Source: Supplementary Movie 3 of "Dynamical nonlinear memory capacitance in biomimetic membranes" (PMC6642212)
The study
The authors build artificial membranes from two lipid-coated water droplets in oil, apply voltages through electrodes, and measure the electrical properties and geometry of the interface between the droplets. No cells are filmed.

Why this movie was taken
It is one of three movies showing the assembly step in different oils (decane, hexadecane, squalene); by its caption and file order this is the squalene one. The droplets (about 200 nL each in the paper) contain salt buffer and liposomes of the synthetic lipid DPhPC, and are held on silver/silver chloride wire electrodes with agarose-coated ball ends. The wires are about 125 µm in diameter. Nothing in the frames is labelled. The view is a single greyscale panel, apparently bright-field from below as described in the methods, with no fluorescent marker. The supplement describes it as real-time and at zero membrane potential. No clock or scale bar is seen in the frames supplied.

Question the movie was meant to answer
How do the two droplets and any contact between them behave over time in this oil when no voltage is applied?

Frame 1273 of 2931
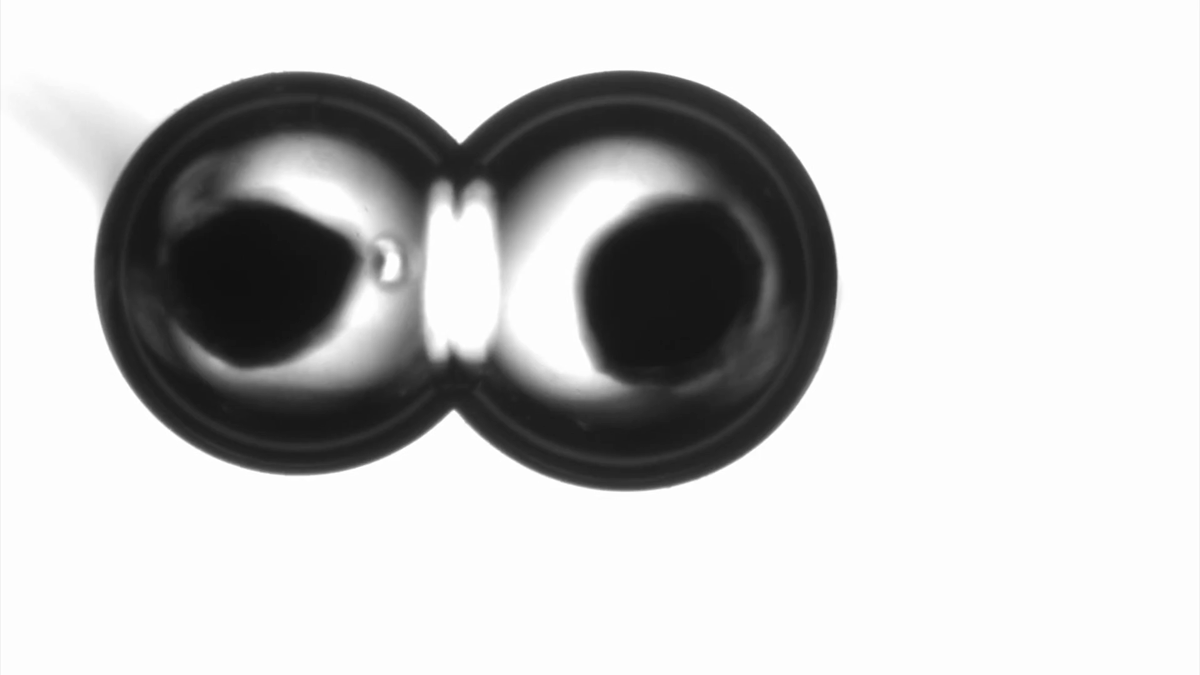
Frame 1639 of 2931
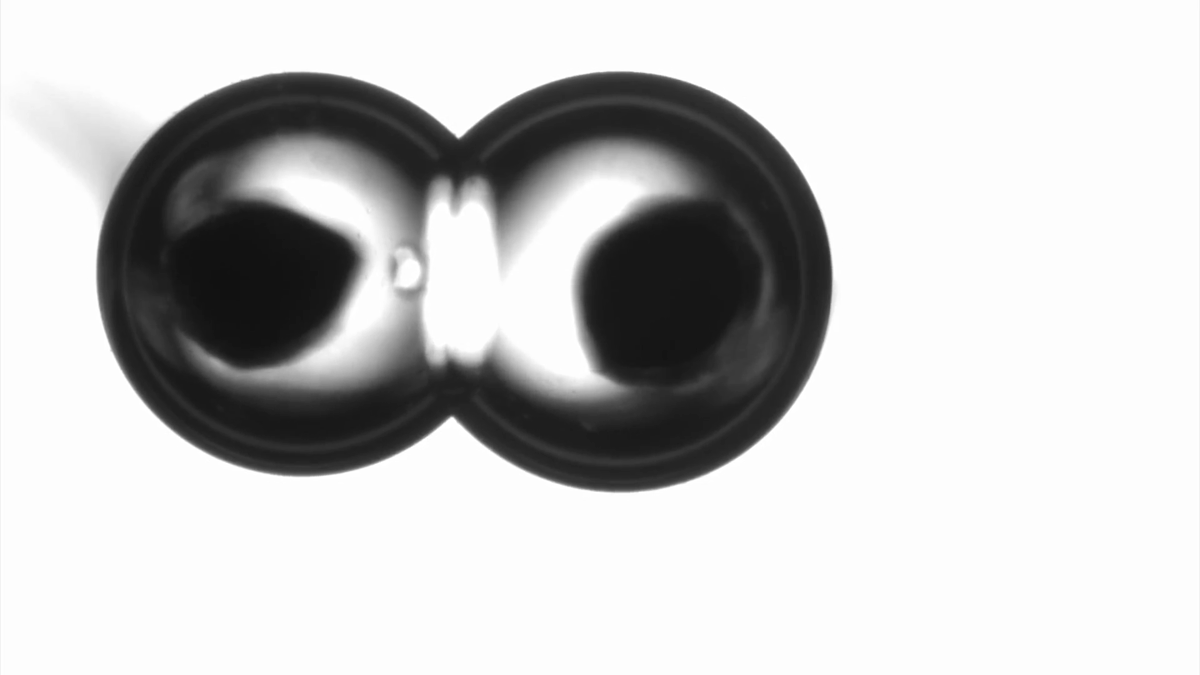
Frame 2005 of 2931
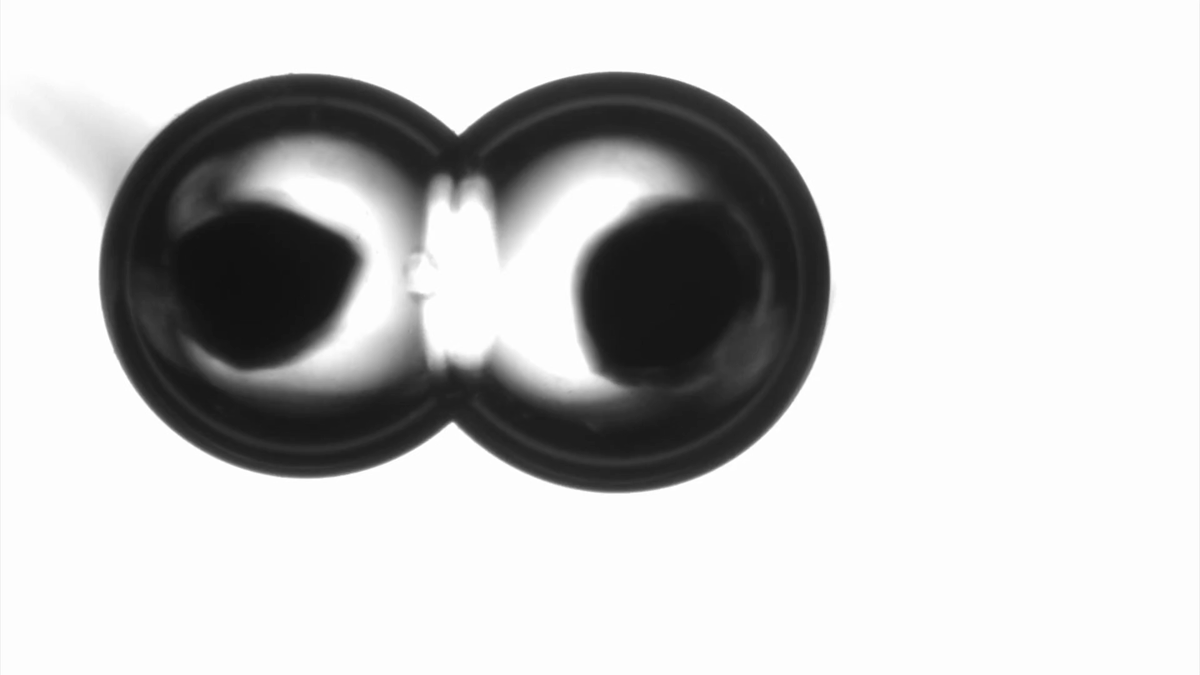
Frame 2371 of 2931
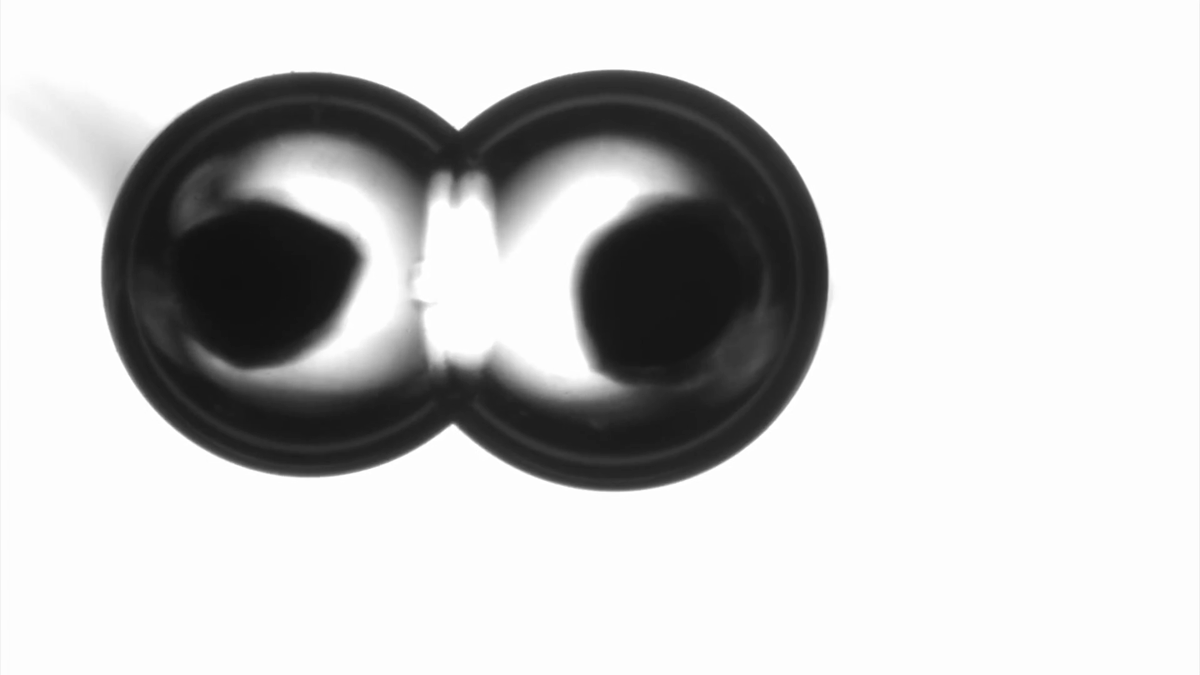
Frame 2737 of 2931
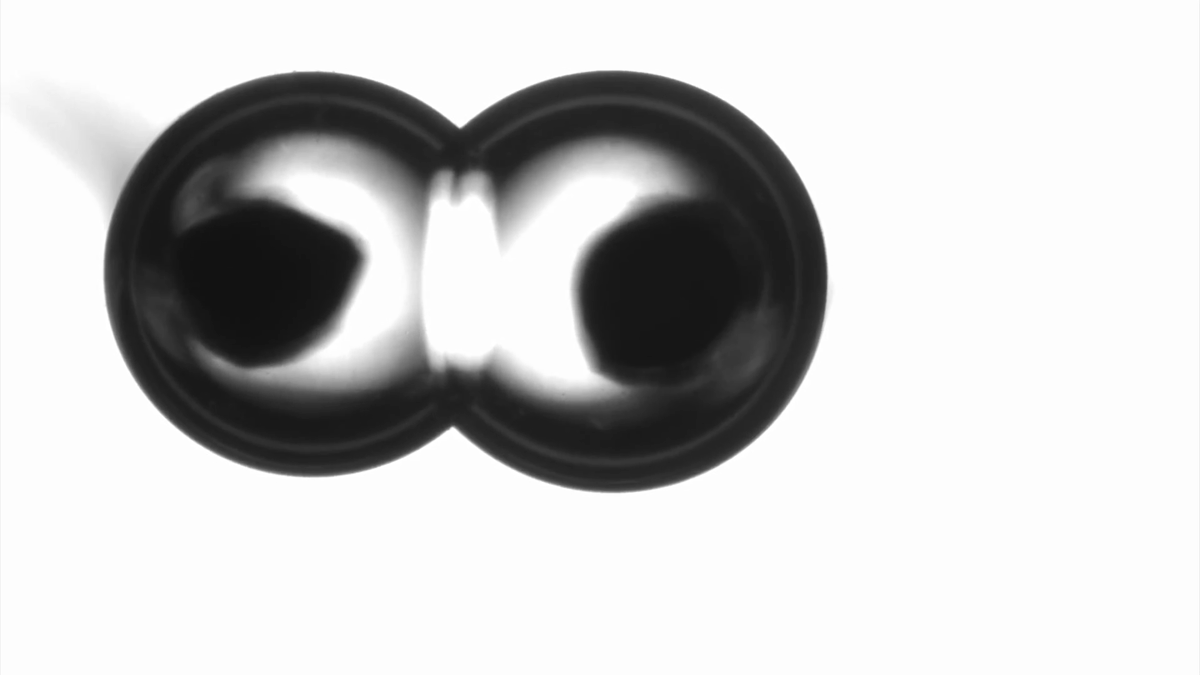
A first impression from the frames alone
The late zipping slows like a logarithm or a very weak power law, not like an exponential approach to balance. The successive gains in contact width in the notes (about 4-5%, 3%, a little over 2%, almost 2% per 366 frames) do not fall by a constant factor: the ratio rises from about 0.7 to 0.8. If time is counted from zipping onset near frame 590, each gain divided by the change in ln(time) is nearly constant at about 0.10. The width therefore grows roughly as log(time), or as time to the power of about 0.1. The last short interval gives about 0.08, and the 907-1273 interval is faster, so this describes only the late phase. One relaxation time toward a fixed contact angle would give a constant ratio. Creep like this suggests a spread of rates: drag in a narrowing oil wedge, rim pinning, or a balance point that itself drifts as lipid adsorbs. The exponent resembles that of slow viscous spreading of wetting drops, but this may be coincidence. The earlier estimate of about 5% further widening assumed geometric decay and would then be too low.

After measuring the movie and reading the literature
Droplet contact widens slowly; its law is undecided
In one film, two lipid-coated droplets in squalene keep widening their contact until the film ends, first quickly and then much more slowly, but the slow part fits a levelling-off curve about as well as never-ending logarithmic creep.

When two lipid-coated droplets meet, their monolayers zip into a bilayer and the contact widens until adhesion balances surface tension. The first reader claimed that in squalene the late widening follows the logarithm of time, or a very weak power, and not an exponential approach to balance. The decisive tests, a second squalene run, a longer film or capacitance, are not available; everything below is one contact.

The numbers are right. I tracked the contact three ways. After frame 1273 gains per 366 frames are 4.5, 3.1, 2.3 and 1.9%, their ratios rise from 0.71 to 0.84, and the log slope stays near 0.10 with onset anywhere from 540 to 660. The wire does not drift, volume is constant to 0.5% and playback shows no speed change.

The inference is weaker. One exponential with a free plateau fits the late window as well as the log (0.206 v 0.214 px raw), and a noise-free copy gives nearly the same 'constant' gain per log time, because the film covers the flat top of t·exp(-t/tau). For creep: the rising ratio (p about 0.01-0.05) and the forecasts from before frame 2200. Against: the exponential is slightly better in every window from 1450 on, where its time constant stops growing.

Over the whole trace from 660, one exponential misses by 5.2 px raw, log by 2.8-5.6, power by 4.2-7.4, and six fixed-balance drag laws by at least 4.5. Two exponentials reach 0.43 px, with a plateau about 4-5% above the last width, but they forecast the end poorly (up to 3.2 px), so the earlier 5% estimate is neither confirmed nor shown too low.

The other oils: 0 of 2 movies keep widening this way. Hexadecane's log slope falls to 0.04-0.05. Decane widens weakly and then stops. Two things count against a squalene-specific story: hexadecane also prefers two exponentials from early on (0.49 v 0.98 px raw), and cut short it can look logarithmic in one of two width measures. An unfinished approach to balance can therefore pass for creep. Hexadecane is also followed for about four time constants, squalene for under two.

The source paper gives only contact size, a typical 20 s to steady state and a one-time-constant radius model. Slow growth to a plateau in squalene was published with Span 80. Best reading: fast zipping, then unfinished slow relaxation. The widening is seen; its cause is untested.

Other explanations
1. True log or weak power creep (about 28%). FOR: late fits on frames 1273-2200 predict the raw end width best (log -0.01 px, power -0.78, exponential +1.5); from 907 free-onset log or power (raw 0.37, 0.34) beat one exponential (1.18); fitted exponential tau grows with window start (474 to 1400); gain ratios rise. AGAINST: fails from 660; needs onset moved to frame 715-778 to fit from 907, after zipping is visibly under way; exponential slightly better in all windows from 1450 on in all three widths; tau then stops growing.
2. One fixed balance with nonlinear geometry (about 6%). Six drag laws: 4.5-7.9 px from 660, 1.15-1.7 px from 907, adequate after 1273 (0.24-0.28 px).
3. Electrode drift or volume change (about 3%). Wire steady, volume constant.
4. Tracking artefact (about 3%). Three geometries agree and the tracker sees levelling in hexadecane.

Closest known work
Nearest: PMC5159868 (opened). Free-standing bilayers in squalene with Span 80: DMPC bilayer diameter and contact angle grow for under 200 s from about 220 to 523 um, then stay constant, attributed to Span 80 removal; DOPC unchanged. Same: slow growth after zipping in squalene, ending in a plateau. Differs: surfactant, lipids, droplet on a flat interface; no fitted law seen in the passages read. What is left as new: a two-stage time course for DPhPC without surfactant, in one film.
PMC7407938 (opened): droplet bilayers with Span 80; delayed adhesion; no growth law in passages read.
PMC9897439 (opened): slow changes in hexadecane droplet bilayers under voltage training; different effect.
PMC6642212, source (opened): one-time-constant radius model.
PMC9156478 (abstract only): Tanner's law for spreading drops, analogy only.
No paper found fitting log or power creep to droplet-bilayer area, but the search covers only openly licensed titles and abstracts.

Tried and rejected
My first draft said decane shows no measurable zipping. That was wrong: stricter circle fits (360 of 424 frames usable) and close-up frames show a weak widening. Its size is near the resolution of two almost touching circles.
Hexadecane as a clean single-exponential control: not so. From frame 863 two exponentials (0.49 raw, 0.43 circles) beat one (0.98, 0.79), and free-onset log ties one exponential for circles (0.787 v 0.786). Cut to frames 870-1050, log (0.57) beats one exponential (0.73) for circles but loses for raw (0.93 v 0.78).
Stretched exponential degenerates (exponent about 0.06; a check version hit a bound). Electrode dark-blob centroids jump when thresholded regions merge, so the wire shadow was used; its registration reads a 2 px test shift as 1.4 px. BIC used an assumed 12 effective points. Block-resampled likelihood: observed values fall outside both the exponential and log distributions for raw and notch-fit widths, so neither late law is complete.

